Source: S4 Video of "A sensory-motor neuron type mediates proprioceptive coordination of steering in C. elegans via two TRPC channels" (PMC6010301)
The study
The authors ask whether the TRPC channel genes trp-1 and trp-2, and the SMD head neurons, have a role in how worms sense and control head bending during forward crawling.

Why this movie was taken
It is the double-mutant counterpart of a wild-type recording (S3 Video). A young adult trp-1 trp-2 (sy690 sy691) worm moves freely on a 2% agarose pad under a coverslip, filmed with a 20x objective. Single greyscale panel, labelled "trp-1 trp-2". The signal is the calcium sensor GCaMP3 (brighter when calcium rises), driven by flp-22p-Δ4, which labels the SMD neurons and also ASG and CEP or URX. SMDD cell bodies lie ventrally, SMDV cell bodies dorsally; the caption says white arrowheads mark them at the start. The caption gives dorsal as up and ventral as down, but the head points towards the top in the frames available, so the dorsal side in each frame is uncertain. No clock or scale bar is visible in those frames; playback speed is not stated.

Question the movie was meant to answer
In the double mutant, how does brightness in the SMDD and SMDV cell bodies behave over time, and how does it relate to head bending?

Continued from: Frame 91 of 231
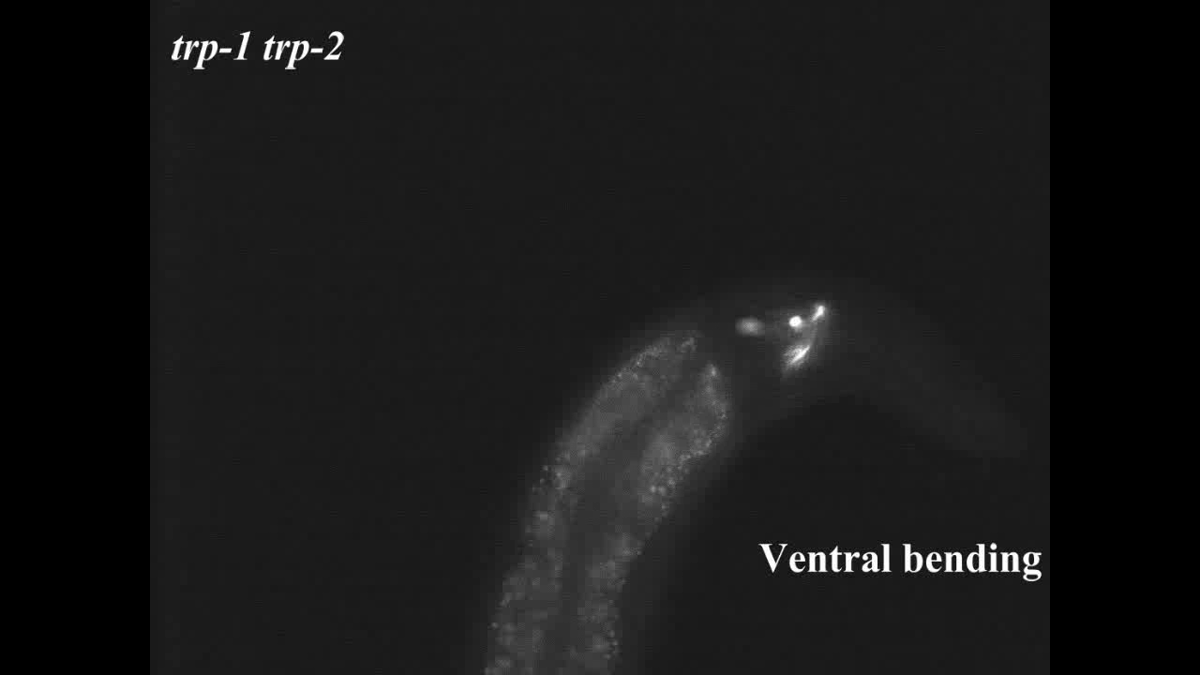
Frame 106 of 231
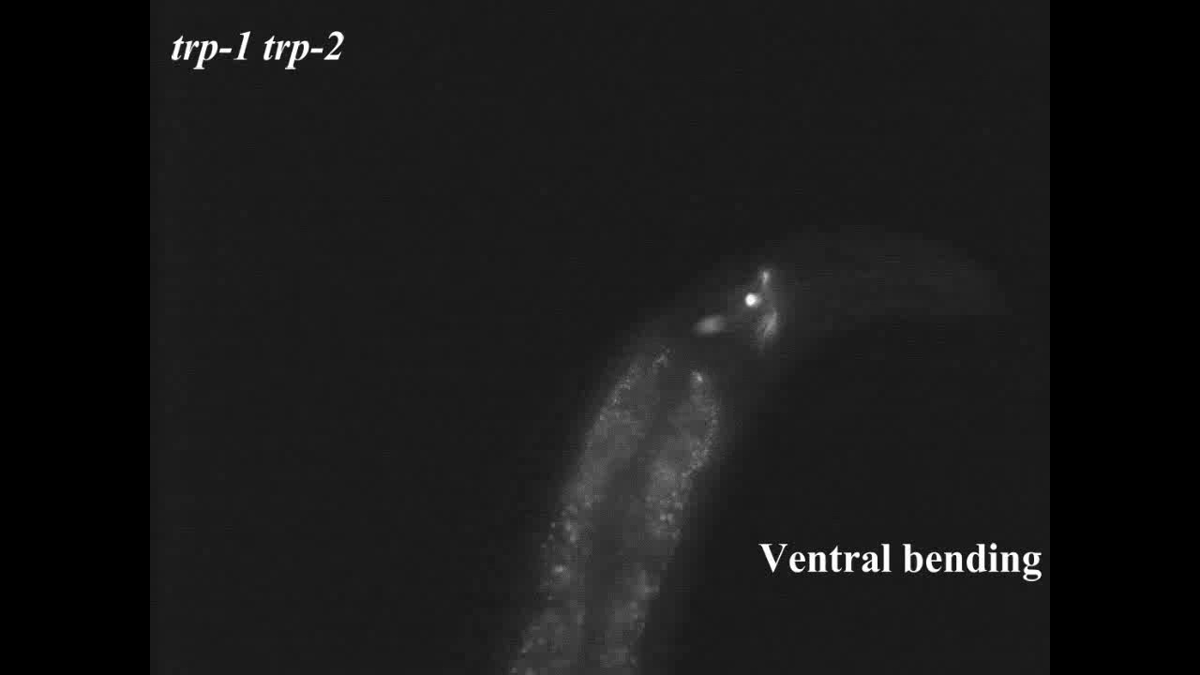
The worm stops crawling forward and backs up a little while its ventral bend loosens. The tip swings out first, then the head curls ventrally again into a gentle arc as the neck and front trunk straighten, so the animal is still clearly bent ventrally. Ventral neck muscle is probably relaxing while some ventral head muscle shortens again. The gut slips backward by about a third of the distance it had just gained, so a brief reversal has begun.

The SMDV soma starts to dim, slowly, though its centre is still near the top of the display. The SMDD-side streaks and the process ahead of SMDV fade much sooner and further, losing most of the light they gained in the ventral swing. Neurites emptying of calcium before the soma would give this order. Some loss of focus contributes, as the oval soma sharpens and then blurs. The fading signals are joined by a faint thread across the neck, so they are probably neurites in the nerve ring. The ventral side falls on a swing where SMDD should rise.

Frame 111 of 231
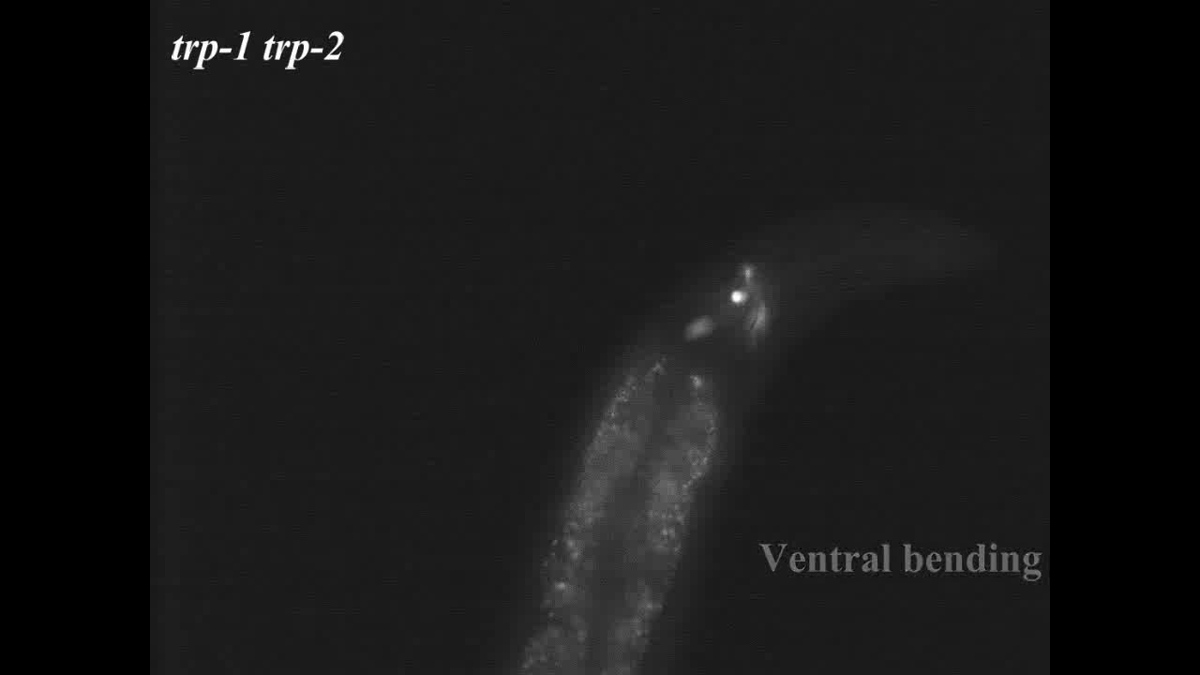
The worm unwinds its ventral bend slightly further: the head makes one small step toward dorsal, leaving a shallower arc that is still ventral. The label then fades over a single image, so the stillness at the end is not a pause by the worm. Ventral head and neck muscle is probably still relaxing. The nerve ring and gut front slip backward again, continuing the slow backing.

The SMDV soma and the SMDD-side streaks each dim by a further small amount. For SMDV this continues the decline that goes with leaving a ventral bend in wild type. For SMDD it is again no rise. The interval is too short to add much, and the oval soma looks rounder, probably because the neck tilted slightly rather than because its calcium changed.

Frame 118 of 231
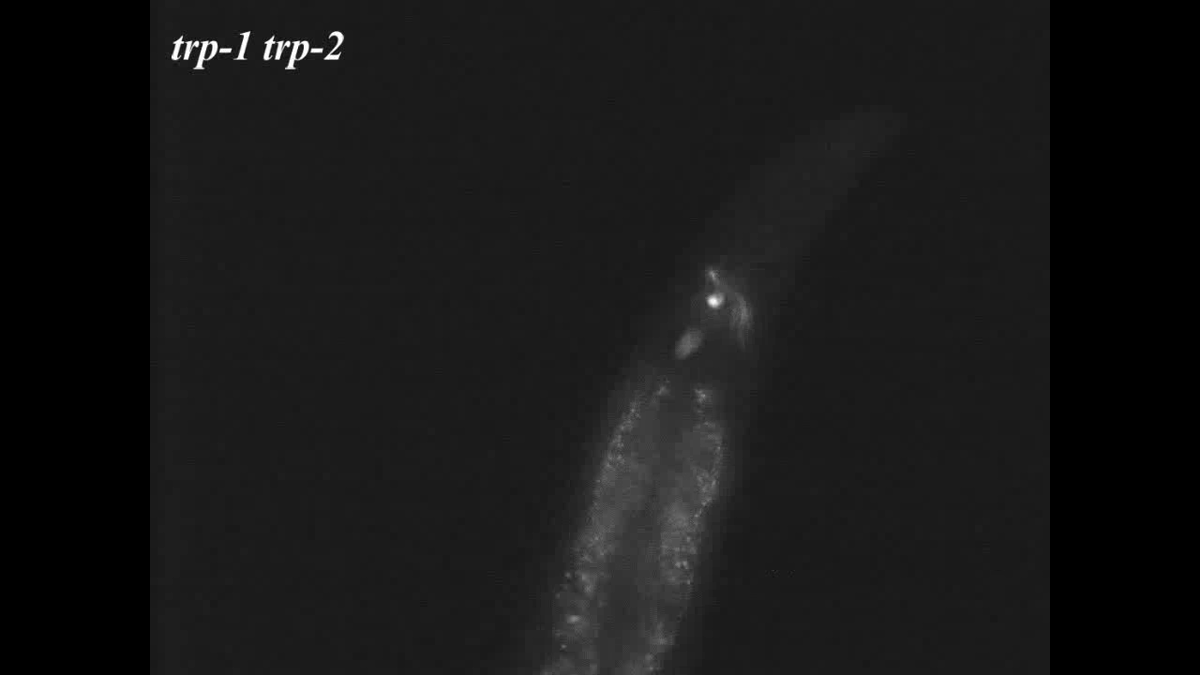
The worm unwinds its ventral bend at a good pace. The head swings by nearly 30 degrees toward dorsal, fast at first and more slowly by the end, which leaves it nearly straight but still angled ventrally to the trunk. Ventral head and neck muscle is probably relaxing while dorsal muscle begins to shorten. The gut front slips clearly backward, so the mutant makes this swing while backing slightly.

The SMDV soma dims steadily and its centre comes down from the top of the display, so the fall can now be seen directly; this is the change expected in wild type as a ventral bend is released. The SMDD-side streaks grow longer and fainter when SMDD should be rising. Stretching of the straightening ventral side probably spreads their sensor more thinly, but that cannot turn a real SMDD rise into a clear fall in the total. The oval soma swings into line with the body axis without a clear change in brightness.

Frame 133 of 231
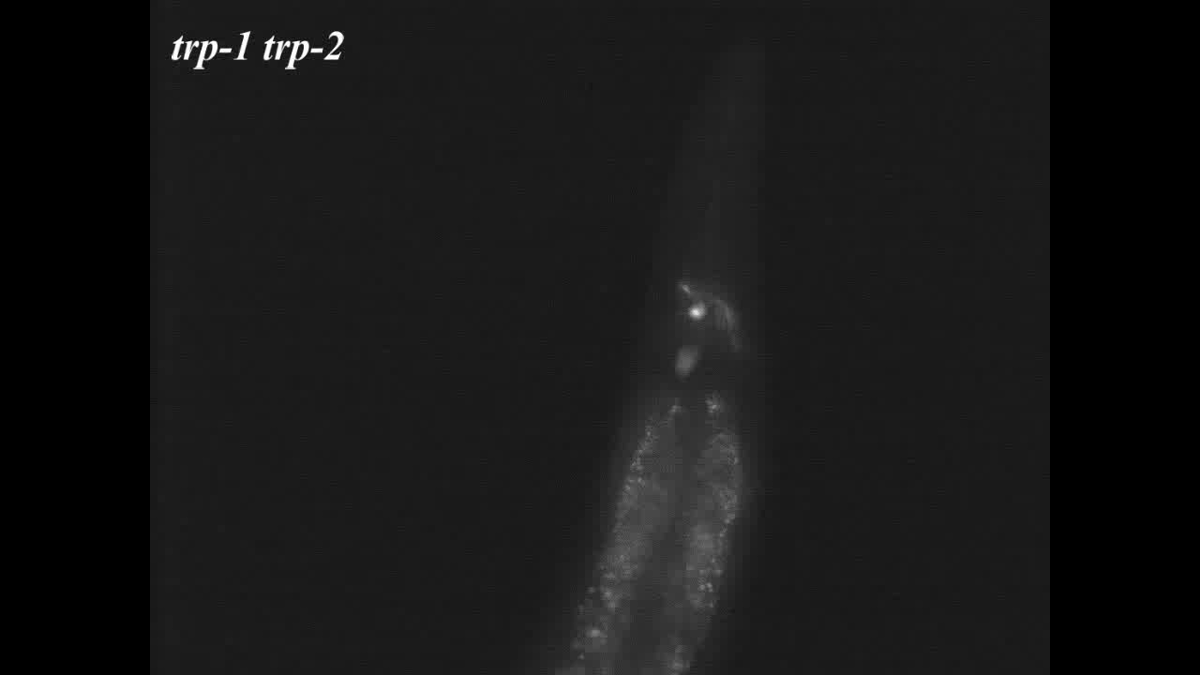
The worm finishes unwinding its ventral bend: the head sweeps steadily toward dorsal and ends about in line with the trunk. Dorsal head muscle is probably starting to shorten while ventral muscle lengthens. The gut front slips farther back, so the double mutant again swings its head without advancing.

The head has now completed a second ventral-to-straight swing, over which wild type should lower SMDV calcium and raise SMDD calcium. SMDV does its part: the soma keeps dimming and has lost about a third of the light it had at the peak of the ventral bend, without changing width, so this is not simply defocus. SMDD does not: the ventral streaks fade to their lowest level yet in this cycle and no soma appears among them. They extend into a faint arc that joins the process ahead of SMDV, which supports their being nerve-ring neurites turning into view. SMDV coupling therefore looks preserved in direction, and the failure lies on the SMDD side.

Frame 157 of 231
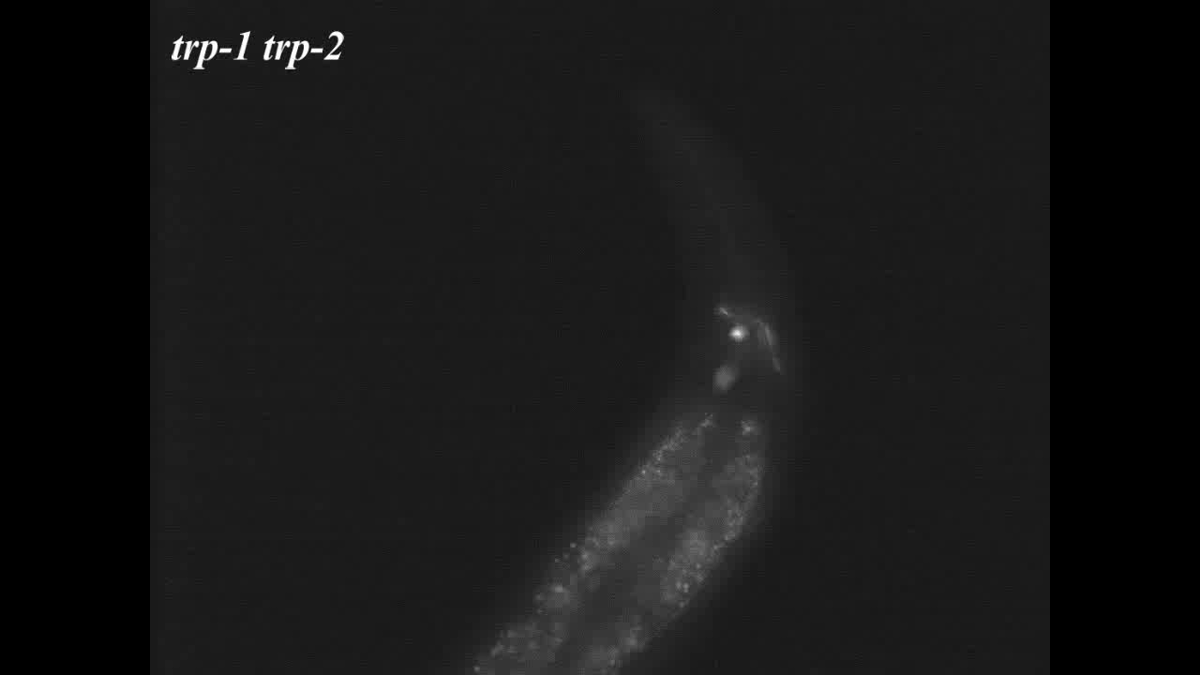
The worm carries its head through into a second deep dorsal bend. The head tilts slowly at first and then swings over more quickly, and head, neck and front trunk form one continuous curve of nearly 40 degrees toward the SMDV side. Dorsal muscle is probably contracting from the head into the trunk, as in the first dorsal bend. The gut front slips slightly backward and toward the ventral side, so the double mutant again bends strongly without clear forward progress.

This is the repeat test. SMDV should be low and SMDD high in wild type. The SMDV soma reaches its low point as the head passes through straight and stays low as the bend builds; its small late gain in brightness comes as the soma narrows, so much of it is focus. On the ventral side the streaks thin into a finer line with no rise at all and no SMDD soma lights up, even though this line is sharp. Two deep dorsal bends now give the same result: SMDV switches low as expected, and SMDD fails to switch on.

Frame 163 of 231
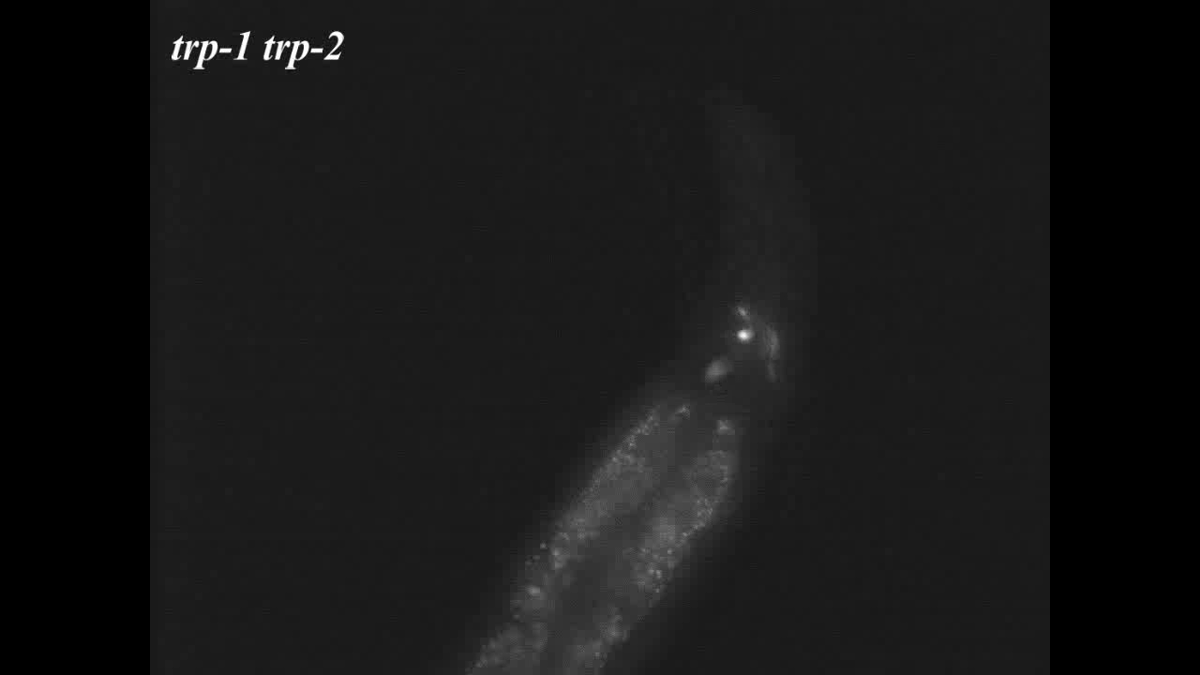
The worm turns back from its second deep dorsal bend. The bend deepens a little more at first; then the head swings toward ventral, leaving a shallower bend that is still clearly dorsal. The neck straightens into line with the trunk, so the remaining curvature sits mostly around the nerve ring and head. Dorsal neck muscle is probably relaxing as ventral muscle shortens. The gut front shifts toward the dorsal side, so the trunk swings against the head without forward progress.

In wild type, SMDV should begin to rise and SMDD to fall on this return. The SMDV soma's centre brightens slightly, but it is also narrowing and its total light does not increase, so this is better read as focus than as calcium. The SMDD-side streaks become shorter and fuller without brightening clearly, probably as the convex ventral side relaxes. The reversal is too recent for slow GCaMP3 to test either neuron strongly.

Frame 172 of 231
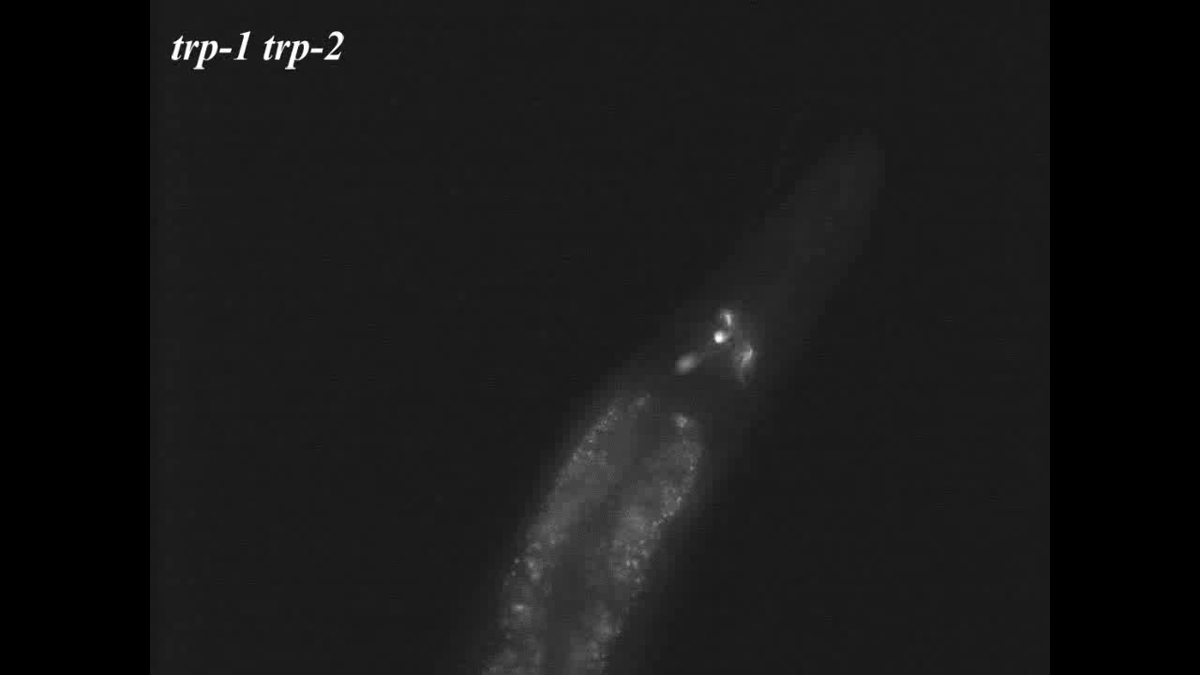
The worm completes its second return from a deep dorsal bend. The head sweeps toward ventral by nearly 40 degrees at a fairly steady pace and ends about in line with the trunk. Ventral head muscle is probably shortening as dorsal muscle lengthens. The gut front moves toward the dorsal side and backward, so the trunk again counter-swings without forward progress.

In wild type, SMDV should rise and SMDD fall here. The SMDV soma brightens, mostly late in the swing, and its rise begins to recruit total light as well as sharpness, repeating what it did at this stage of the first return. The process ahead of it brightens into a hook and the SMDD-side streaks become shorter and brighter with it. Light from the whole nerve-ring region rises by about a third while the gut stays constant, so this is more than neurites tilting into focus. The ventral streaks again move with SMDV and not opposite to it, as they would if they were SMDV's own processes or if SMDD had lost its normal phase.

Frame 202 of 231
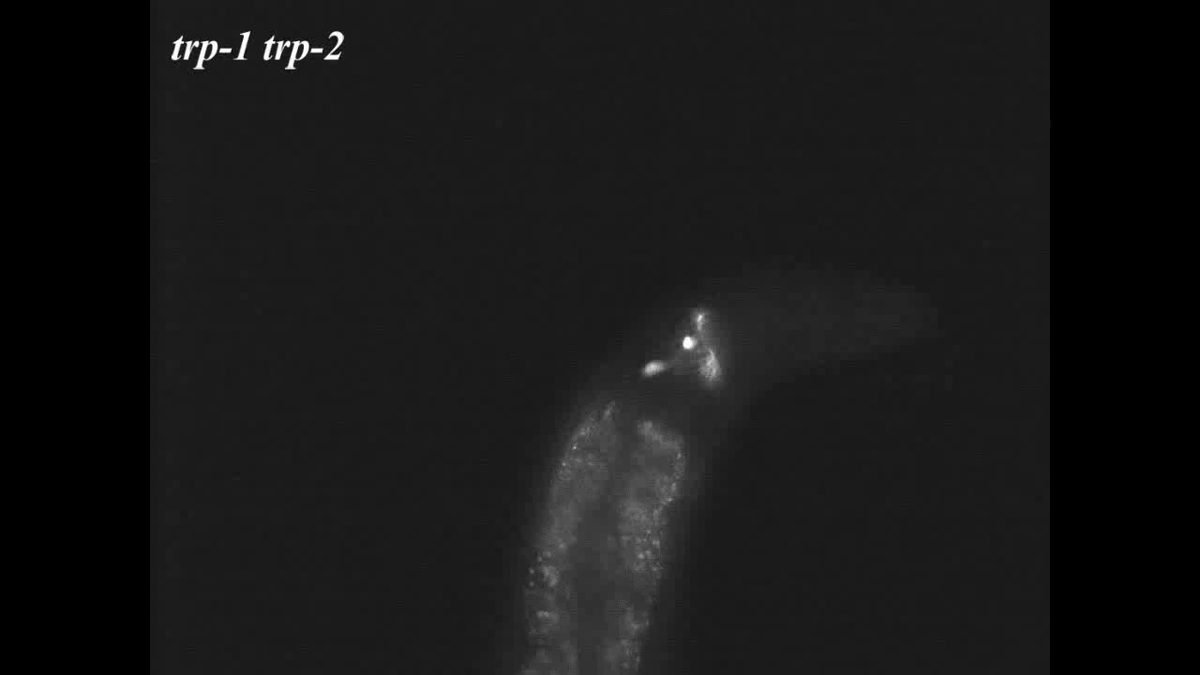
The worm drives its head into a second deep ventral bend, then begins to release it from the front. The tip curls first and the head hooks round by nearly 80 degrees; it stays hooked briefly before the tip swings out toward dorsal, leaving most of the curvature at the neck. Ventral muscle is probably contracting from head to neck, then relaxing first at the tip. The trunk turns against the head, but the gut makes no net forward progress, so the mutant again bends strongly without clear crawling.

The SMDV soma brightens with the bend and then holds a plateau, about half again its dorsal-bend light and partly clipped by the display. This second cycle repeats the first, so SMDV calcium still follows ventral bending. The SMDD-side streaks and the process ahead of SMDV brighten with it, stay bright while the head is hooked, and dim first as the tip opens, while the soma is still bright. SMDD should be falling here, so its normal phase is absent on the ventral side. The oval soma sharpens last, as the front gut blurs, so depth is also shifting.

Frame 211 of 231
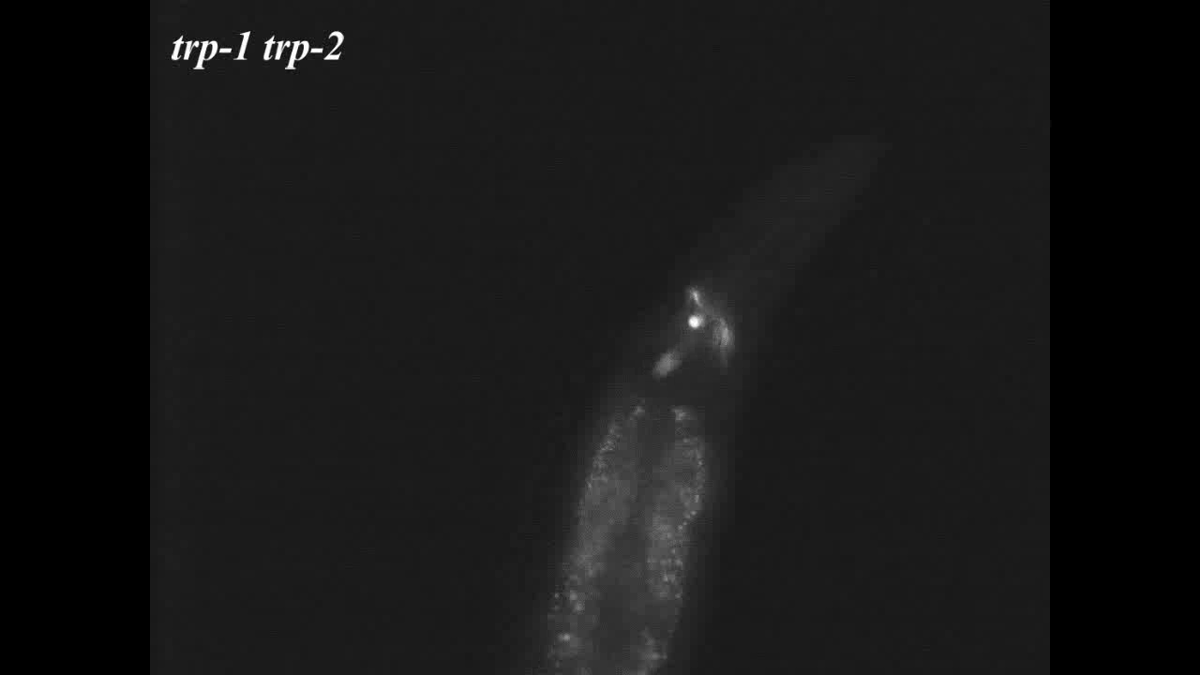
The worm unwinds its second deep ventral bend. The head opens toward dorsal by about 30 degrees, fastest at the end, leaving it nearly straight but still angled ventrally to the trunk. Ventral head and neck muscle is probably relaxing and lengthening. The trunk swings toward ventral against the head. The nerve ring shifts forward as the bend opens but the gut front advances little, so this is mostly unbending rather than crawling.

In wild type, SMDV should begin to fall and SMDD to rise. The SMDV soma dims modestly and its centre comes off the display ceiling, the expected direction. The SMDD-side streaks and the process ahead of SMDV become thinner and dimmer, having started to fade earlier than the soma, as in the first unwinding. The oval soma broadens and blurs with them, so part of the fading is focus. Either way the ventral side shows no SMDD rise as the head turns back.

